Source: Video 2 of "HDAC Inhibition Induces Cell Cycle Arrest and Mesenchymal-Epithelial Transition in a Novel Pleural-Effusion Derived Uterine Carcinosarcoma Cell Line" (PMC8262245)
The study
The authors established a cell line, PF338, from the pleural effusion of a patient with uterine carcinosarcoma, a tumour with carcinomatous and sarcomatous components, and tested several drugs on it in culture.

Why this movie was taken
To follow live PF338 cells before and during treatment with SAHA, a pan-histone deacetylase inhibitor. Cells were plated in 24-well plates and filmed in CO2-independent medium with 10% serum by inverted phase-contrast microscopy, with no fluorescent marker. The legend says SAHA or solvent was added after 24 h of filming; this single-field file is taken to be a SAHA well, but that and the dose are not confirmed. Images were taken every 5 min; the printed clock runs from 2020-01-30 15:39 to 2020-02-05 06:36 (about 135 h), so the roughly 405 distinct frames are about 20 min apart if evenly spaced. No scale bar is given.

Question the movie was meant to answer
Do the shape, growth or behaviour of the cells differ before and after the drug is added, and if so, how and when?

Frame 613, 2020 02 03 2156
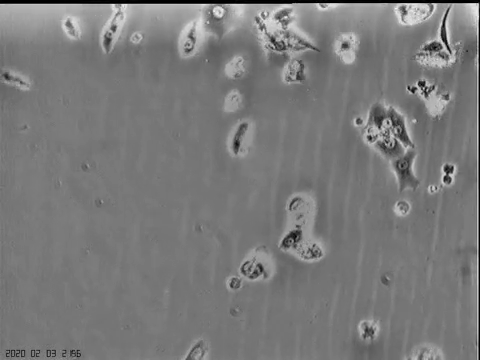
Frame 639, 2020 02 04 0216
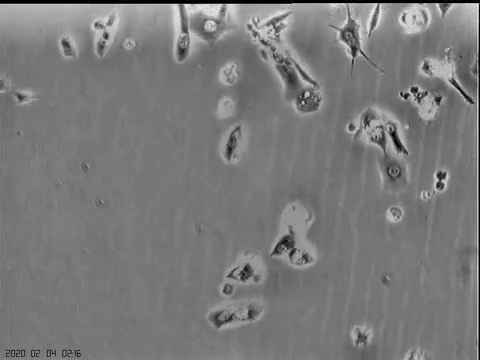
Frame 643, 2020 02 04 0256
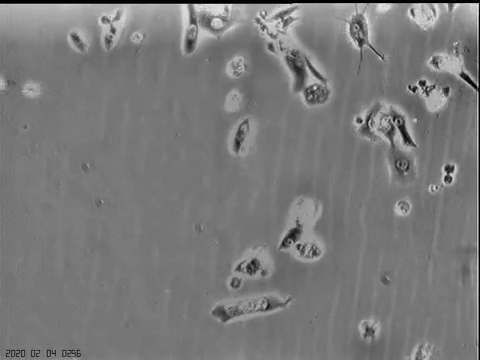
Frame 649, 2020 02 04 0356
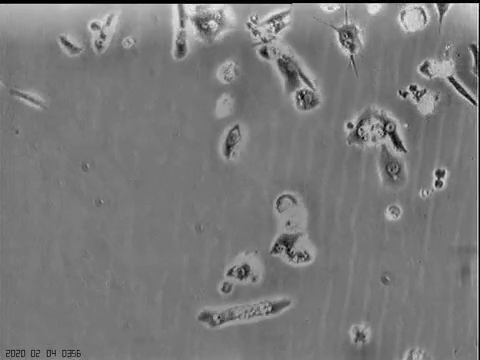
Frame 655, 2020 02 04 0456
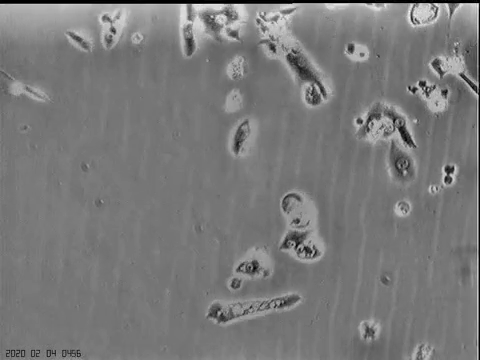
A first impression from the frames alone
A sheet with about four nuclei releases a one-nucleus piece without a visible mitosis. Frames: at about 555-613 the clump is one thin, concave-edged sheet with roughly four ring-like nuclei and no resolved internal borders. Two nuclei lie close together near the lower tip at 555-578. By 601-613 one remains in the clump and the other sits in the piece being drawn out. That piece stays tethered, then frees itself by about 677. No rounding precedes this. Established: multinucleate or polyploid cancer cells can arise from failed cytokinesis or fusion, and pieces can separate by traction. Inference: the sheet may be partly syncytial and shedding a mononuclear cell after the planned HDAC-inhibitor addition. Overlapping separate cells remain the simplest alternative.

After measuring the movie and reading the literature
A separate cell crawls out of a clump
One tumour cell leaves a small clump without dividing as it goes, but a line that looks like a cell border already lay between it and its neighbour about ten hours before a gap opened, so this is most simply one ordinary cell walking away and not a fused, many-nucleus cell shedding a piece.

The claim was that a thin sheet holding about four nuclei, with no internal borders, releases a one-nucleus piece without mitosis, perhaps because it is partly a syncytium. The decisive test, whether a dye crosses between the nuclei, cannot be run: there is no membrane or cytosolic marker. Everything below concerns one departure from one clump.

The movement is real. Four ring-like nuclei can be followed at 555-613, and the lowest moves from 7 to 25 px from its neighbour in the piece that is drawn out. A thin contact lasts to about 651, and the cell is free by 677-685. It does not round up during this time. The clock is continuous and no frames repeat.

The key premise, absence of borders, does not hold for the departing cell. While the two lower nuclei almost touch, a bright line stands between them, 31-70 grey levels high in 8 of 8 tested frames (557-575). The same test beside the lone nucleus later gives 12 or less in 31 of 32 readings; one reading of 33 goes against a clean separation. Between 591 and 613 a ridge lies between the nuclei in 12 of 12 frames, and none lies inside the departing cell in 4 of 4. The line is seen 10 hours before a clear gap. Reading it as a membrane is inference. An earlier, unguided version of the test was less clean, borders are poor at 543-555, and the top-right nuclear pair gives weak values of 0 to 14. I therefore claim a border only between the departing cell and its neighbour.

History agrees: the clump earlier shows several bodies and a pinched lower lobe. That the lobe is this cell is inferred. The clump rounds at about 467-473, so an earlier mitosis making the two cells sisters is not excluded.

In the growth movie without drug, 2 of 4 hand-chosen regions show a cell leaving a group. Nuclei are not resolved there, so only the departure repeats. Rates and any effect of SAHA are untested.

The source paper reports multilayer growth and flattening under SAHA, and not this event in the parts read. The nearest known behaviour is detachment from neighbours (PMC7140442). Splitting of multinucleate cells (PMC3349023) and giant-cell budding (PMC11394378; PMC11199982) require a shared cytoplasm, which is not shown here.

The finding is ordinary: one bounded cell leaving a clump. The novel reading keeps about 3%.

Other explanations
1. Syncytium shedding a one-nucleus piece (cytofission or amitotic budding), about 4%. For: no mitosis in L, borders unclear at 543-555, a thin last contact. Against: the line between L and M in 8 of 8 and 12 of 12 tested frames. The decisive dye test cannot be run. 
2. L and M are sisters of a mitosis before 531 that separate late, about 6%. For: nuclei close at 555; the clump is rounded and bright at about 467-473. Against: no metaphase or furrow could be assigned. It would still be ordinary cell separation. 
3. SAHA causes the departure: cannot be tested (well and dose unconfirmed, one field, no rate). Departures also occur without drug. 
4. Image artefact, below 2%: the clock is continuous and no frames repeat. Phase halo between two thick overlapping cells could brighten the early line, but it would still mean two bodies.

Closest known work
Nearest: PMC7140442 (opened in passages): epithelial cells detach from neighbours and migrate away, contacts broken by traction and edge activity; same behaviour, different cells and stimulus (EGF). PMC8262245 (opened): same cells and movie, reports flattening and multilayers. PMC3349023 (opened in passages): multinucleate osteoclasts split after a thin bridge into compartments holding several nuclei; the rival mechanism, differs because a border-like line precedes separation here. PMC11394378 and PMC11199982 (opened in passages): reviews of amitotic budding from polyploid giant cancer cells; a shared cytoplasm is not shown here. PMC12904004 (search abstract only): budding of irradiated giant cells. Left as new: nothing beyond one more example of a cell leaving a clump.

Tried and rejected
Automatic ring detector found at most one weak peak per frame, so nuclei were placed by hand. Its stage-shift template locked onto a halo peak, so absolute displacement is not claimed. Phase correlation followed the fixed background, not the jitter. Line profiles cannot test nuclei under 13 px apart. The unguided off-axis column test had no control and sometimes picked another edge; it was replaced by a position-limited test with a lone-nucleus control. First run of that script failed for memory. The nuclear size comparison was dropped as unstable. My earlier statement that the border preceded the gap by seven hours was wrong; the frame count gives 10 h to the gap and 19 h to full release.

